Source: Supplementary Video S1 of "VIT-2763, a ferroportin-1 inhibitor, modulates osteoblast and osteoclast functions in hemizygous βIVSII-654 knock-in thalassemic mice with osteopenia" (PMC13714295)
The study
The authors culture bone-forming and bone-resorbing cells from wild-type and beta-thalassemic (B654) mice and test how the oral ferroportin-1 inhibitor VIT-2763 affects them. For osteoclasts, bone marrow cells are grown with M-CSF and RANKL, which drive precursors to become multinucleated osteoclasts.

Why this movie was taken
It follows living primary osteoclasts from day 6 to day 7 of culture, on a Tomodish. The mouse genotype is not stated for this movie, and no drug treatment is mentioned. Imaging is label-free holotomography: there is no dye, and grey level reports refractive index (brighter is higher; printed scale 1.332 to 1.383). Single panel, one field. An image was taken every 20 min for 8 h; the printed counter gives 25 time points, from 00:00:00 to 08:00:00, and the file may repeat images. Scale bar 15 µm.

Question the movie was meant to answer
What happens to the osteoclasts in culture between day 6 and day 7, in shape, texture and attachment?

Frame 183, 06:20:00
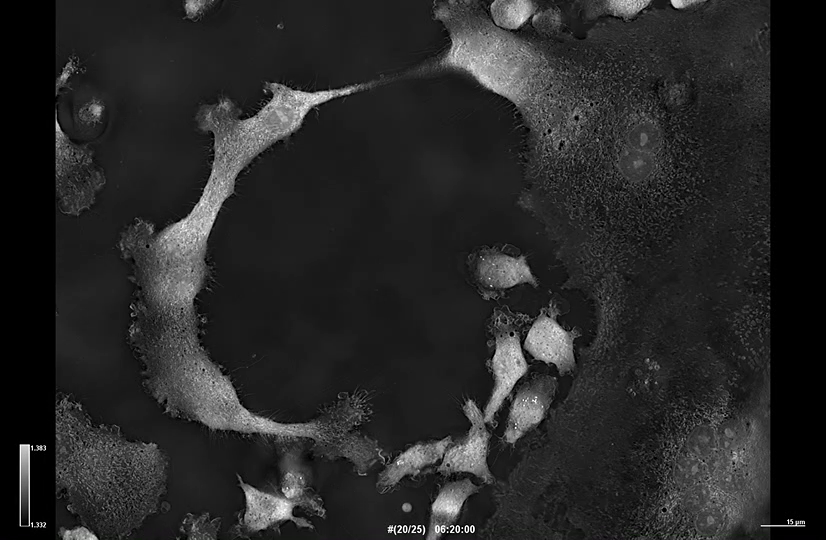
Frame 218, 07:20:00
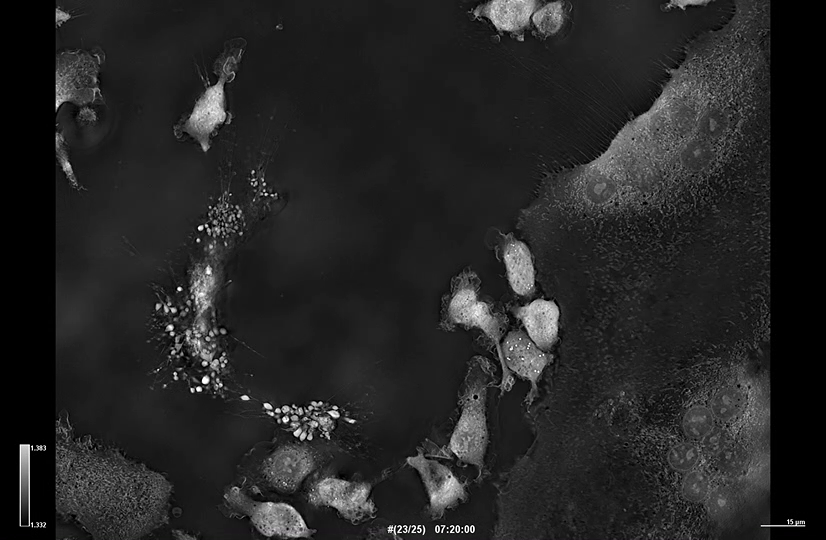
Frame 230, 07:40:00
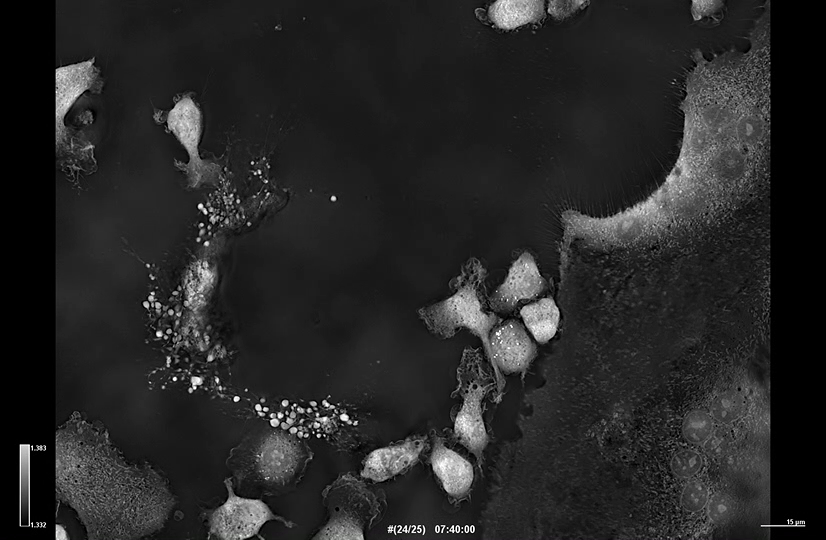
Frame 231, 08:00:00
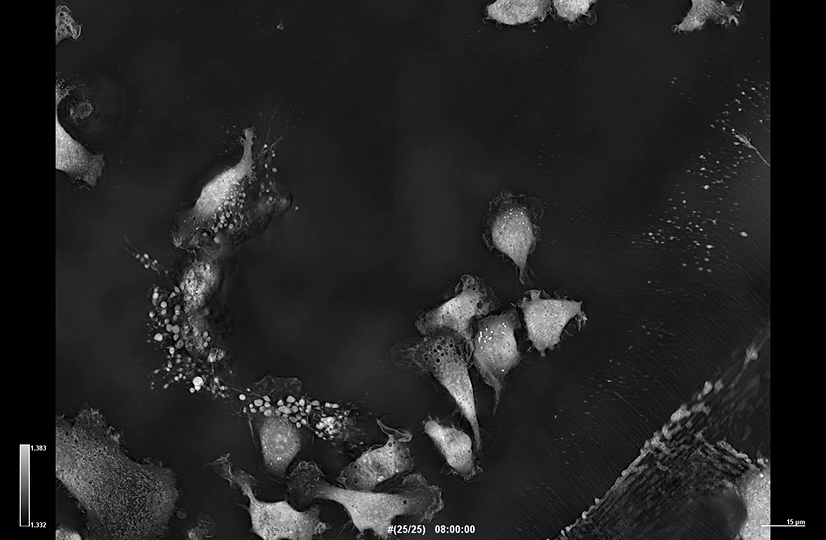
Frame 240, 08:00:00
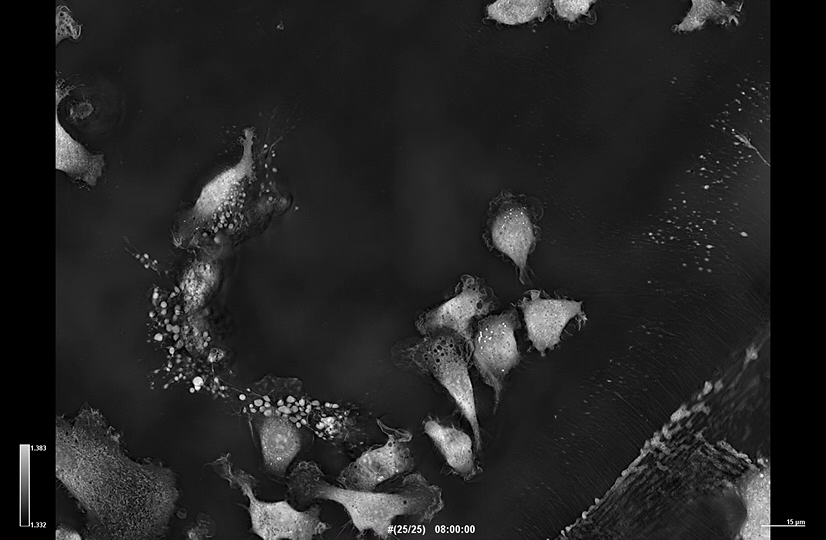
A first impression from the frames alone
The dying fragment contracts, then its apoptotic bodies lie back along its old crescent footprint. Seen: at 06:40 the dense mass sits on the crescent's former outer side. At 07:00 it is a compact column shifted roughly 25 µm inward, with a fan of aligned small beads on its outer side. At 07:20 the bodies lie farther out and farther up again, in a C-shaped line close to the 06:00-06:20 crescent. The third flat cell nearby keeps its position, which argues against stage drift. Inference: the bodies may stay tethered to stretched retraction fibres and be drawn back once actomyosin tension fails. Alternatively, beads left on the fibres may swell into round bodies. The notes treat this as simple fragmentation. If tethering is real, it would keep remains in place for clearance.

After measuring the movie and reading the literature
Dying osteoclast fragment contracts, then spreads back outward
In the one event filmed, a piece of a dying bone-resorbing cell pulled itself about 25 µm inward, and 20 minutes later its remains lay back over ground the living cell had covered, possibly drawn by thin threads still fixed to the dish.

An adherent cell that dies by apoptosis contracts. Here, in one event, a severed crescent of an osteoclast did more. Between 06:40 and 07:00 it shrank into a beaded column about 26 µm inward, with fans of fibres running back to the old cell edge. By 07:20 that column's ground was empty to background level and the remains were strung out in a C over the old site. The share of bright material inside the 06:00 outline rose from 28% to 74%, inside the 06:40 outline from 10% to 67%, and only to 51% inside the 06:20 outline; four thresholds agree. The first reader's observation holds, with the return partial.

It is not drift: beads at the fibre tips re-match at a shift of 1-2 pixels, above false-shift controls, while clusters moved 23-25 µm. Nor is it one bulk displacement: no single shift overlays more than a third of the bright pixels, and extent grew from 56 to 83 µm.

What moved the remains is untested. No tension, labels, depth or fast frames exist. Recoil along anchored fibres fits best, at about 55%. Three of four cluster motions lie near their fibre axis; the fourth, at lower right, moved only 4 µm and about 15° off. The mid-band mean also runs off the fan axis. Alignment would fit any motion guided by fibres, including microtubule-driven extension, known in late apoptosis. Summed grey fell by nearly two thirds at 07:00 and recovered little, so lift-off and settling, or loss of material, remain open. Bead rounding is compatible with more and larger bodies in the outer zone, but cannot explain why the column left its place. A small cell lay 1.5 µm from the lower-right cluster at 07:20, so carriage is not excluded there; the left cluster stayed 28 µm from any.

The source paper uses the movie only to show that osteoclasts die at day 6-7. All supplementary figures were opened, and none shows this. The nearest paper, the "footprint of death", already describes anchored actin-rich remnants that round into vesicles and mark the death site. What is left is the outward return of the main remains, seen once. A second osteoclast collapses onto similar beaded fibres at 08:00, where the movie ends. The deciding test is imaging at 1 min or faster in 3D with actin and microtubule labels while cutting fibres on one side: recoil predicts no return on the cut side.

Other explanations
ACTIVE OUTWARD EXTENSION (late microtubules, apoptopodia), about 17%. For: a late microtubule network helps disperse chromatin fragments; monocytes form beaded apoptopodia. Against: fibres with the same tips already exist at 07:00. Not excluded without labels.

LIFT-OFF, THEN SETTLING OR RE-ATTACHMENT, about 13%. For: grey sum falls at 07:00; osteoclasts can round, partly detach and re-attach. Against: the remains are beaded and broken, not a respreading cell. No z data.

BEAD SWELLING OR ROUNDING ALONE, about 7%. For: left-zone bodies 15, 31, 48, 46 at 07:00-08:00; total area 13, 56, 95, 94 µm²; median 0.70, 1.28, 1.05, 1.45 µm², as in FOOD rounding; moved-in bodies would also raise these. Against: the column itself left its place.

FLOW OR CARRIAGE BY SMALL CELLS, about 6%. For: at lower right the nearest other cell is 1.5 µm away at 07:20 (8.5 µm at 07:00), so carriage there is not excluded; the gap at the top narrows from 52 to 15 µm. Against: the left cluster stays 28 µm away at both times, and motion diverges.

STAGE DRIFT OR FRAME ERROR, under 2%. Against: tips fixed to 1-2 px, divergent motion, counter in order.

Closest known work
Nearest: PMC12528690 (passages opened), "footprint of death": retracting apoptotic cells leave F-actin-rich membrane anchored to the substrate, which rounds into ~2 µm vesicles that mark the site for phagocytes. Same: anchored fibres, beads rounding at the old footprint, the retention idea. Left as new: the main remains moving back outward after contraction (1 event), and an osteoclast case; the paper has most contents retracting with the body, and no return was found in the passages read.

PMC4490561 (passages opened), beaded apoptopodia in monocytes. Differs: protrusions form after blebbing; here fibres are left by retraction.

PMC8087448 (passages opened): caspase-cleaved ROCK1 drives apoptotic contraction; no recoil in passages read.

PMC8508646 (passages opened): late microtubules and fragment dispersal.

PMC3349023 (passages opened): osteoclast fission, apoptotic compartments, rounding and re-attachment. Differs: mostly intact living parts.

PMC2330067 (passages opened): osteoclast death counted in fixed samples.

PMC7801485, PMC7295057, PMC7938889 (openings in search only): osteoclast apoptotic bodies, osteomorphs.

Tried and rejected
Phase correlation on large patches and 32-36 px tile matching gave no reliable registration, because cells move and background is featureless; a check returned nothing. Bead-tip matching against shifted nulls replaced them: clear for 07:00-07:20, but for 07:00-07:40 and 07:00-08:00 it is near or, at lower right, at or below the null maximum in several settings, so later registration is not claimed. A fibre ending at (265,357) at 07:20 looked like a trail of the returning mass, but one ending there exists at 06:40, so it was not used. Searches for recoil in apoptosis gave nothing relevant.

